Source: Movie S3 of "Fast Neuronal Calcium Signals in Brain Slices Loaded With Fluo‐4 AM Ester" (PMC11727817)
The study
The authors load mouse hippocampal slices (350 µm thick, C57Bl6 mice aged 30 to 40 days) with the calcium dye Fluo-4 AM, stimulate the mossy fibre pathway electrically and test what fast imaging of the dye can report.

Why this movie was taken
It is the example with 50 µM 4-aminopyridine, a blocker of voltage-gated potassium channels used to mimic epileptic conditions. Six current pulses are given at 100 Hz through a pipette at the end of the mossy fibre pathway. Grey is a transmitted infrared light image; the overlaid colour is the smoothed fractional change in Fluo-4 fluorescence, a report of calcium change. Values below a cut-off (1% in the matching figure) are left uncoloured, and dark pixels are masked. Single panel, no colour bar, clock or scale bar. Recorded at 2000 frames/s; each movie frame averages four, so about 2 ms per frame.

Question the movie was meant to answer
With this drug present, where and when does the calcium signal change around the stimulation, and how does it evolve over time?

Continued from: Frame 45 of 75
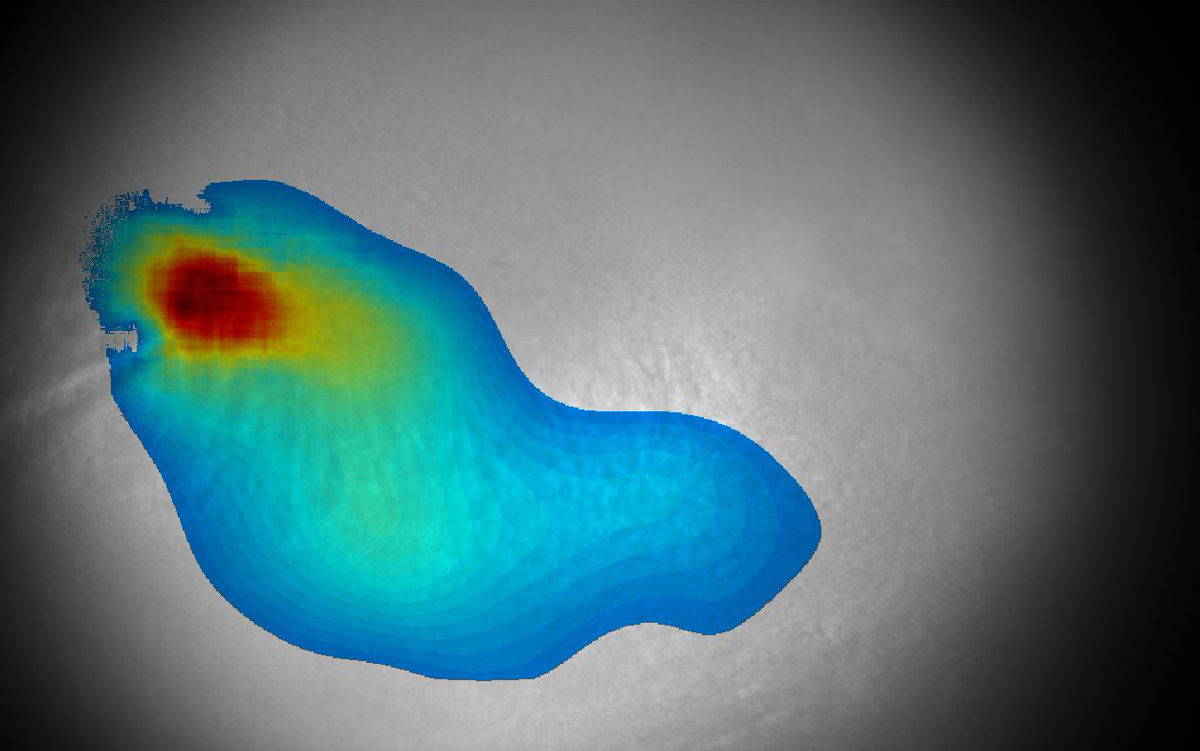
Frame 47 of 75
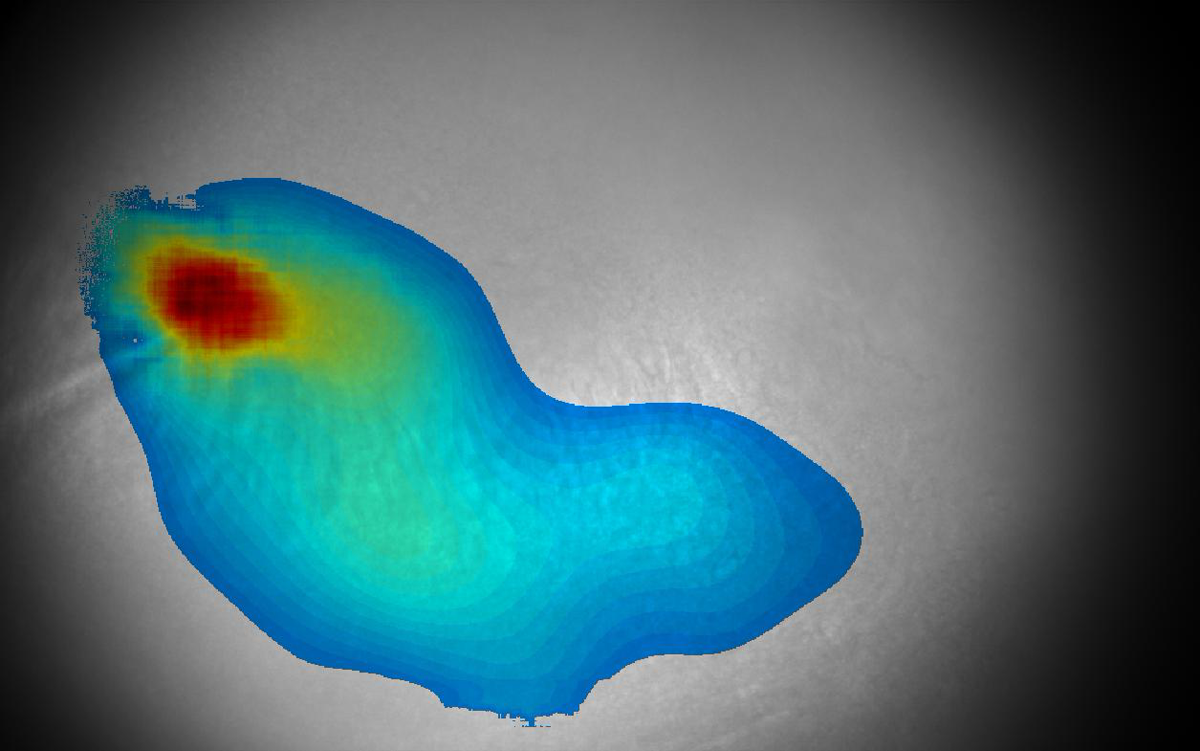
Pyramidal cell activity is now building with little new calcium at the stimulated fibres. Fluo-4 fluorescence at the pipette stays near its plateau, with the strongest zone shrinking slightly. Six steps have been counted there, and the moment for a seventh on the 10 ms rhythm, about now, passes without one. The six-pulse train has therefore very probably ended with the surge near 80 ms.

Meanwhile the second centre strengthens and stretches along the band, and the lobe beyond it brightens. Its far end advances mostly in the first 2 ms, then broadens. Recurrent excitation outlasting each input, with 4-aminopyridine boosting glutamate release, is a likely cause. Residual mossy fibre release could also prolong the rise: calcium in mossy fibre boutons falls slowly, over hundreds of milliseconds, and supports asynchronous release after a train (PMC7685170). Slow dye kinetics could contribute too.

The signal also fills the recess on the convex side and reaches farther into probable stratum oriens, consistent with active recurrent axons and basal dendrites. Its ragged outermost patch may be a masking or edge effect. The far band remains undetected.

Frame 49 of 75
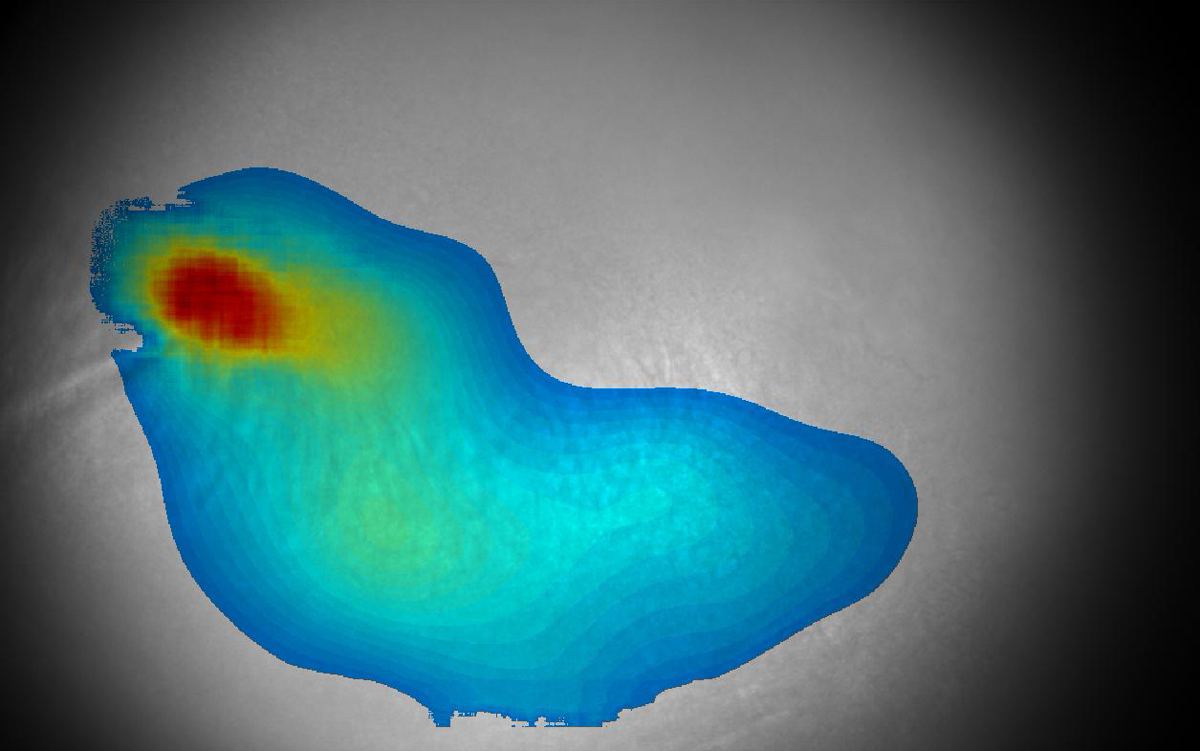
Pyramidal cells are now sustaining and spreading activity without a fresh push from the stimulated fibres. Fluo-4 fluorescence at the pipette has eased, its strongest core fading most in the last 2 ms, as expected with all six pulses delivered.

Over the same 4 ms the second centre intensifies and in the last 2 ms closes into a shallow peak of its own, no longer just a ridge running down from the pipette. Light scattered or signal spreading outward from the tip should leave no such peak, so this is better evidence that calcium is entering locally in the cell-body band. The lobe beyond it brightens and advances along the band at a nearly steady pace. Calcium entry therefore continues in cells already recruited while others join. Recurrent collaterals re-exciting the population, with 4-aminopyridine prolonging spikes and boosting glutamate release, fit best. Lingering mossy fibre release or late rises in slower cells could still contribute.

The convex recess between the second centre and the lobe has almost filled, suggesting a continuous active stretch through the cell layer and probable stratum oriens. A small late bulge toward radiatum may be dendritic calcium, but needs confirmation. The most distant band remains below the cut-off.

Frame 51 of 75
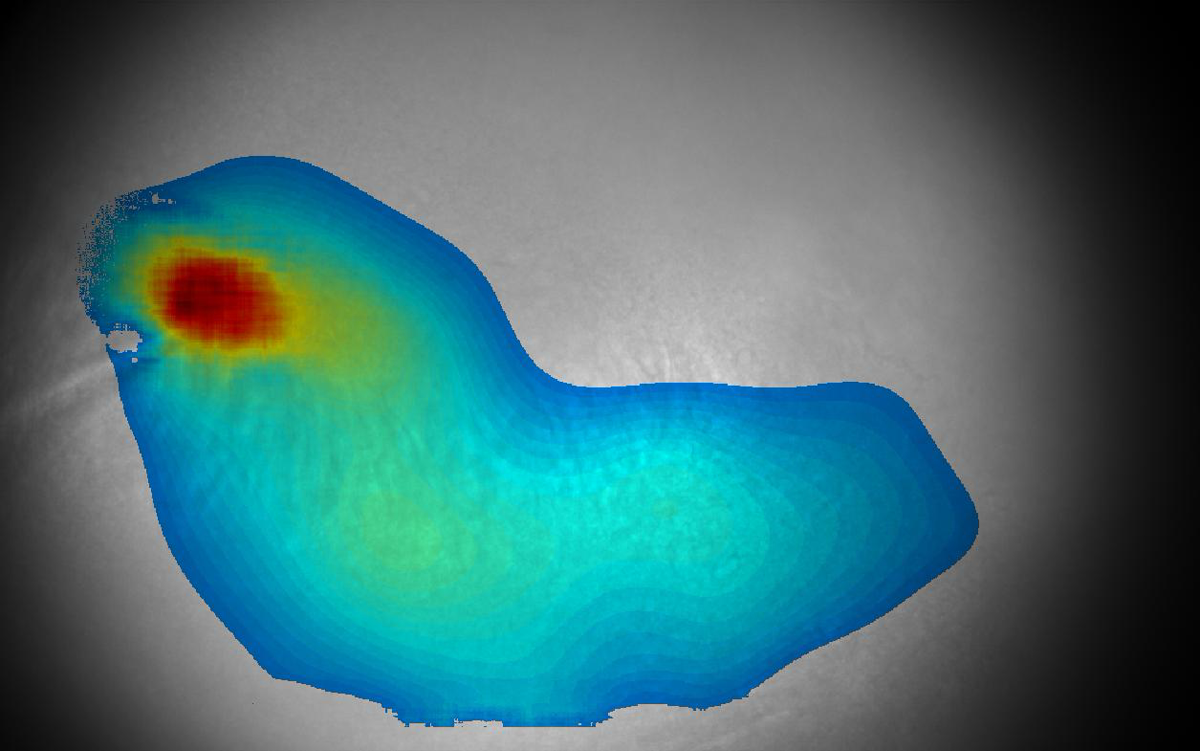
Pyramidal cells keep building activity after the train, and the response now spreads more clearly into their dendritic side. Over 4 ms, Fluo-4 fluorescence strengthens at the second centre and in the lobe beyond it, where a third, weaker peak is emerging. The far end advances along the band, more in the first 2 ms than in the second, and broadens toward probable stratum lucidum. Back-propagating spikes may be raising calcium in apical dendrites there, although mossy fibre boutons could contribute.

Calcium at the pipette also recovers modestly, its core growing slightly in both steps. All six pulses have already been counted and the rise is far weaker than their surges, so a late pulse is unlikely. Recurrent activity re-exciting cells or terminals near the tip is possible, as is noise; in mossy fibre boutons, 4-aminopyridine can also make the axons fire repeatedly on their own (PMC11256220). The bulge toward radiatum near the pipette persists and merges into a smoother margin, supporting dendritic calcium there. Angular outer edges are probably partly smoothing or masking. Tissue beyond the lobe remains undetected.

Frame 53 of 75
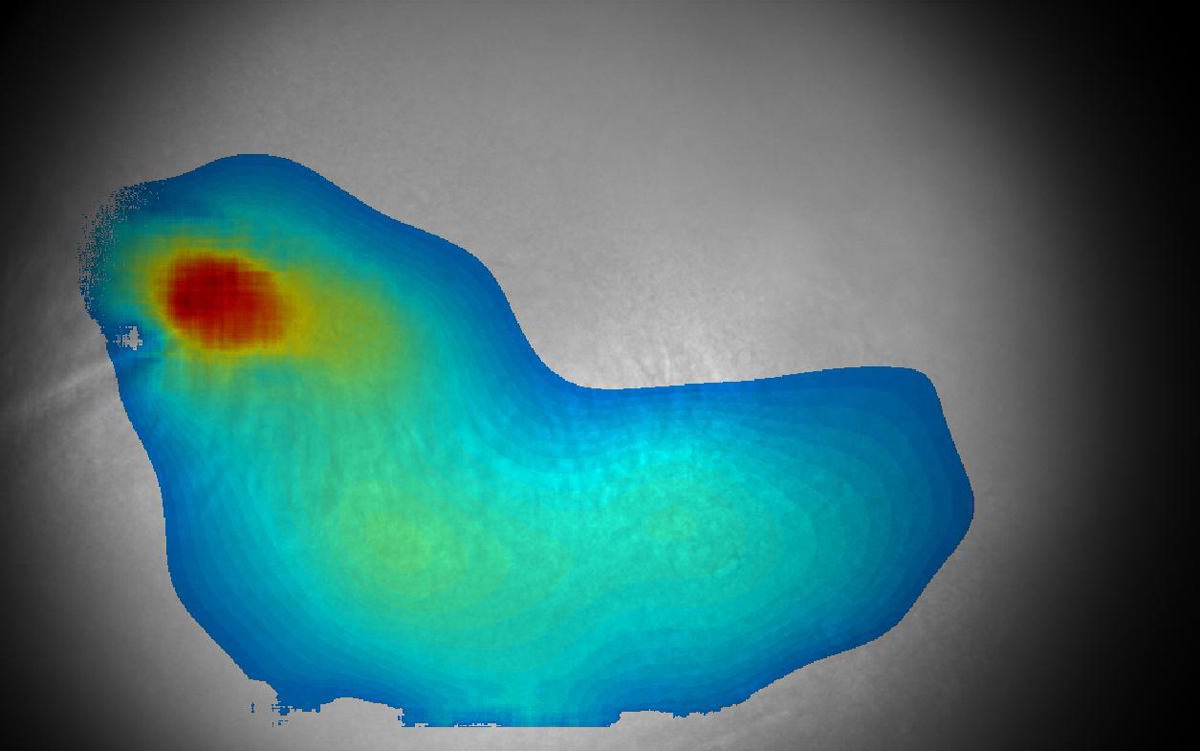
Pyramidal cells already recruited keep gaining calcium, but for these 4 ms the response stops advancing along the band. Fluo-4 fluorescence rises at the second centre and in the third peak beyond it, and the dip between them on the convex side fills further. The lobe's far end holds its position and turns blunt, widening toward probable stratum oriens and, mainly in the last 2 ms, toward the apical dendrites. Continued firing that loads basal and apical dendrites would explain growth across the band without new spread along it. An earlier stall lasted only briefly, so this may not be a lasting limit.

Calcium at the pipette eases in the first 2 ms and then holds, so the modest recovery I noted was probably noise or short-lived, not a late pulse. The convex margin nearest the pipette also draws back slightly, perhaps as weakly driven cells there fall below the cut-off. The strengthening population thus still appears sustained by recurrent excitation, although slow dye kinetics could prolong the rise.

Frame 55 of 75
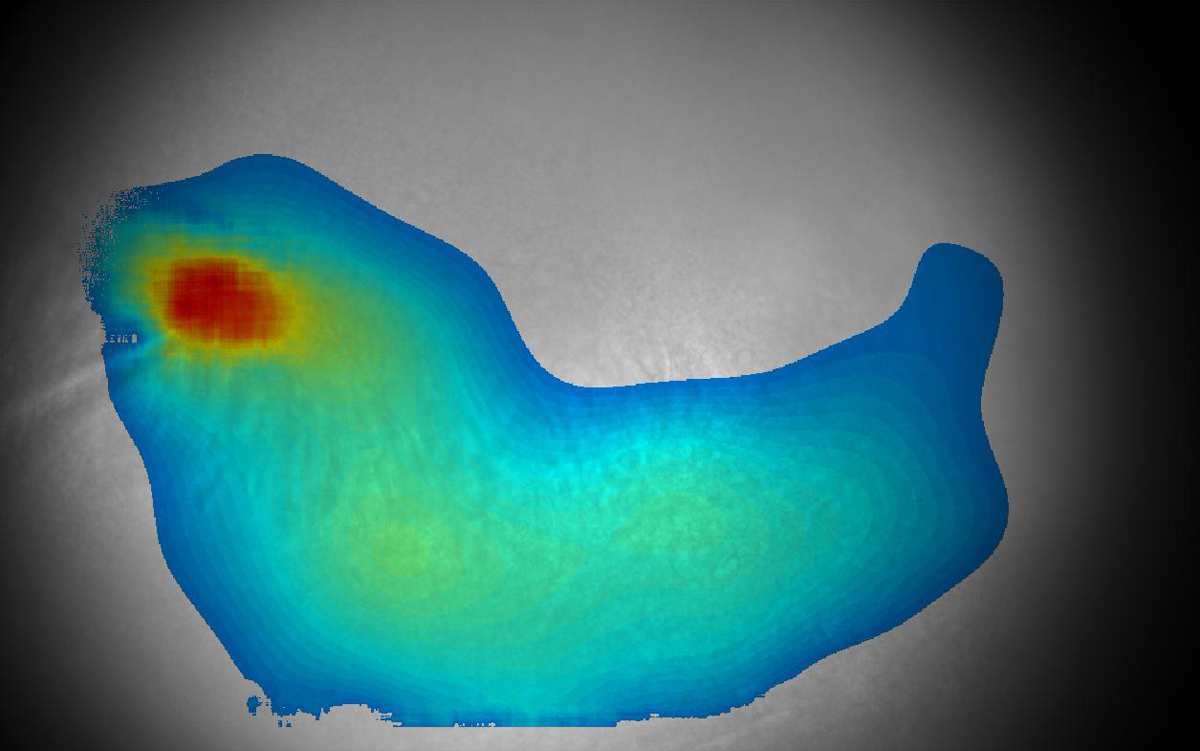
Pyramidal cells are spreading activity again, so the halt in my last note was another brief pause. Over 4 ms the lobe's far end advances modestly in both steps, while Fluo-4 fluorescence strengthens at the second centre and in the third peak behind the front. Rising calcium in cells already recruited, alongside new recruitment, fits continued recurrent firing with 4-aminopyridine boosting transmitter release.

A narrow extension also appears from the far end within the first 2 ms, turning toward the concave side, then thickens. It may follow the curve of the cell layer or report calcium in apical dendrites and their inputs. It is barely above the cut-off and lies near the dim field edge, so an abrupt threshold crossing could make it look faster than any real wave.

At the pipette, calcium holds for the first 2 ms and then eases, its strongest core shrinking by more than a third, with no sign of a new pulse. The convex margin there moves outward again, so its earlier retreat was not a lasting loss of active cells.

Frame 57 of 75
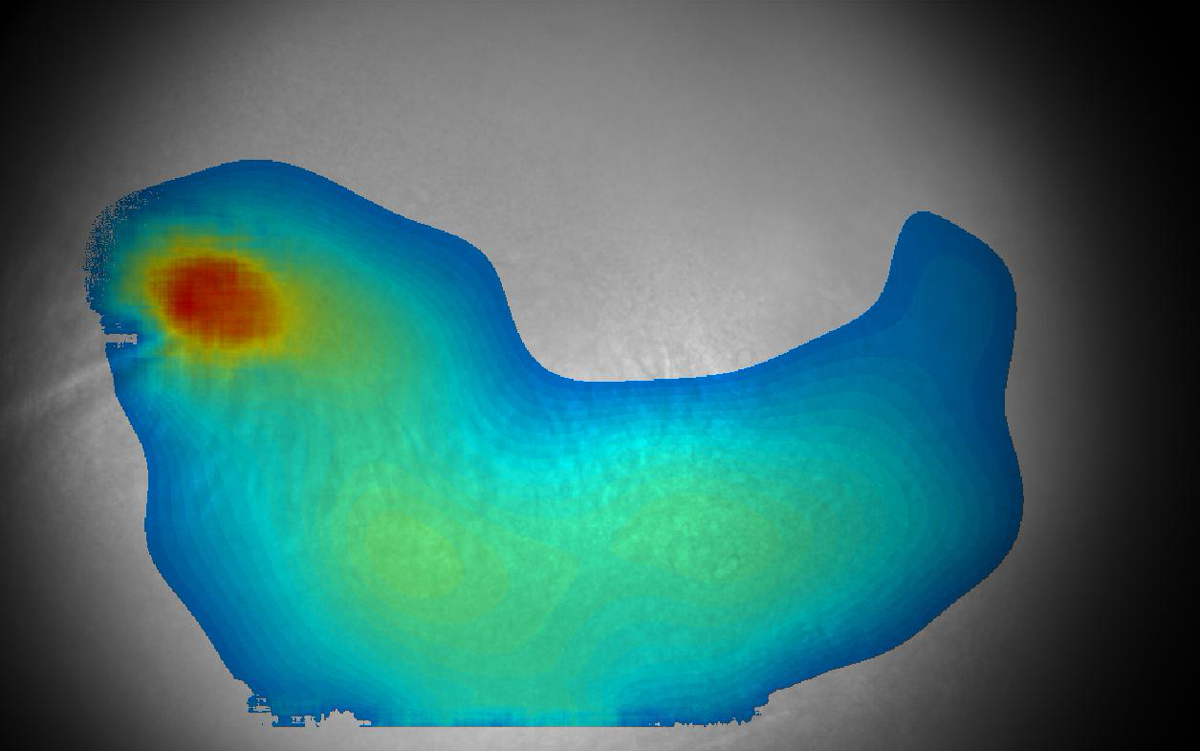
Pyramidal cells continue to gain calcium and to recruit tissue at the far end, while the stimulated fibres recover. Fluo-4 fluorescence fades in the core at the pipette, mainly in the last 2 ms, yet the second centre strengthens and broadens, and the active stretch joining it to the third peak fills further toward probable stratum oriens. The third peak rises in the first 2 ms, then spreads more than it intensifies. This divergence again fits recurrent firing that outlasts the stimulus, with 4-aminopyridine enhancing release, although slow dye kinetics could contribute.

The far extension first brightens inside and widens, then lengthens in the last 2 ms. Its persistence and internal gradient make a brief threshold flicker less likely than I suggested. Excitation may be following the curving cell layer, or apical dendrites and their inputs may be responding; faint signal near the dim field edge leaves both its exact course and speed uncertain.

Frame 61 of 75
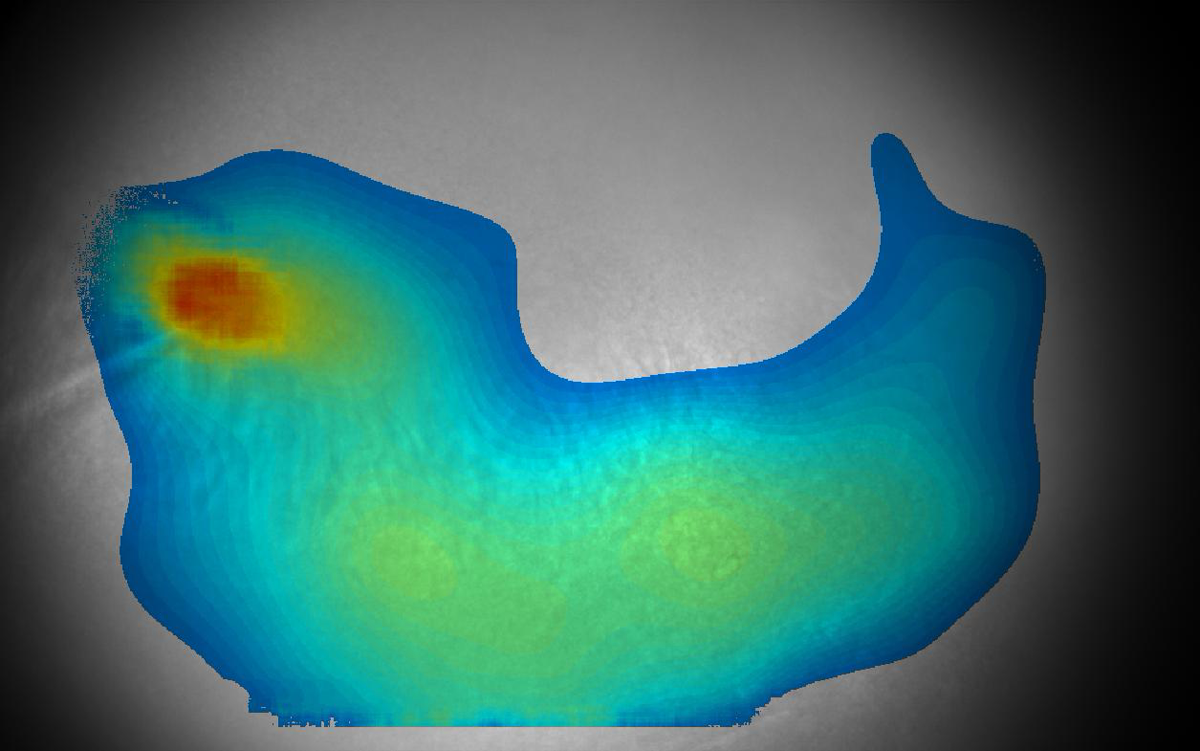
The pyramidal cells farther from the pipette have caught up with those nearer it, so the population response is now strengthening away from its source. Over about 8 ms, Fluo-4 fluorescence in the third peak climbs unevenly, with its clearest gain near 6 ms, until it matches the second centre, which gains less and levels off at the end. Calcium at the stimulated fibres fades overall, with one small rebound near 4 ms and no surge like those of the train. Passive decay or scatter from the tip cannot produce this gradient; recurrent firing, with 4-aminopyridine boosting release, can, although local dye loading and kinetics also affect peak size.

The far extension draws back in the first 2 ms, then advances and ends as a thin spur. Its retreat makes the tip unreliable as a wavefront, but tissue behind it brightens overall, so recruitment there is probably real. Late widening on the convex side near the pipette may reflect more basal dendrites and recurrent axons crossing the cut-off.

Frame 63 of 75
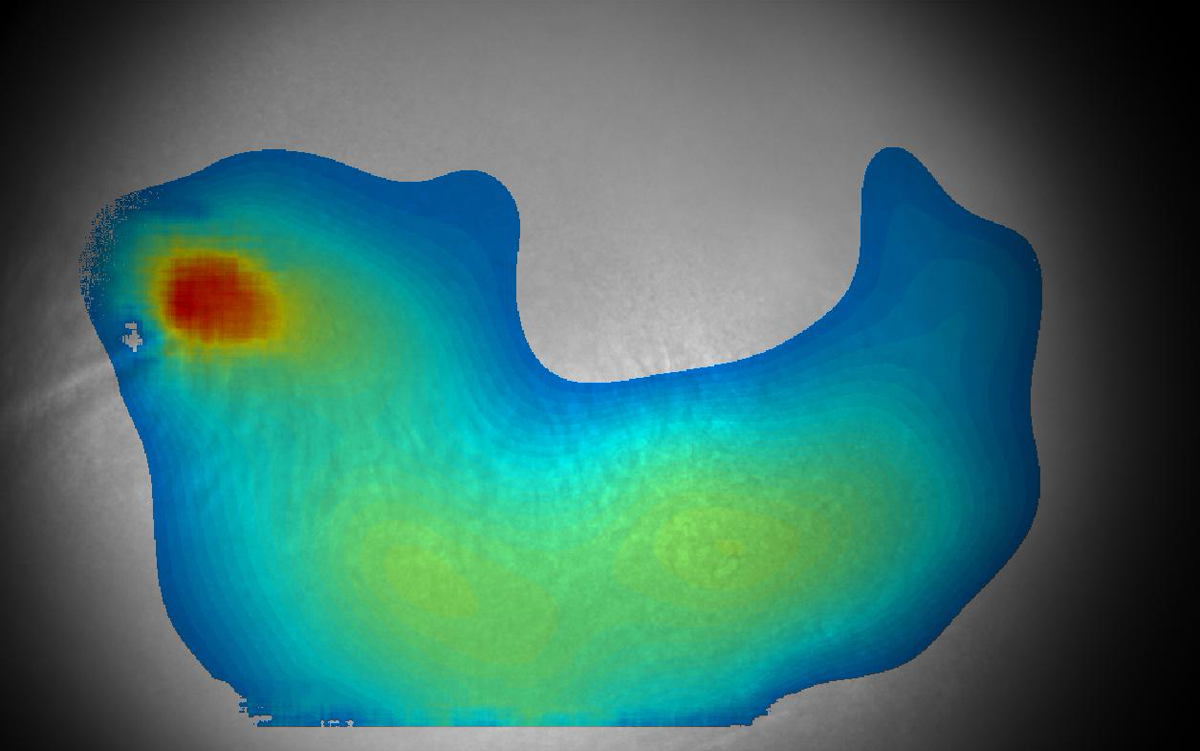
Pyramidal cells away from the pipette are still gaining calcium, so the population response has not yet peaked there. Over 4 ms, Fluo-4 fluorescence in the third peak rises in both steps and its active area broadens, while the second centre gains less. The population's centre of activity thus keeps shifting along the band, as expected from recurrent excitation with 4-aminopyridine boosting release, though slow dye kinetics may still contribute.

The far spur shortens slightly but thickens, suggesting that tissue along it is joining the response without the tip advancing.

Calcium at the stimulated fibres also recovers modestly, mainly in the first 2 ms. Pyramidal firing could be re-exciting nearby dendrites or terminals, but an earlier recovery there proved short-lived. A new bulge toward radiatum grows in both steps and may report apical dendrites, although it is barely above the cut-off.

The convex margin near the pipette draws back clearly, so the widening in my last note was probably threshold fluctuation, not lasting recruitment.

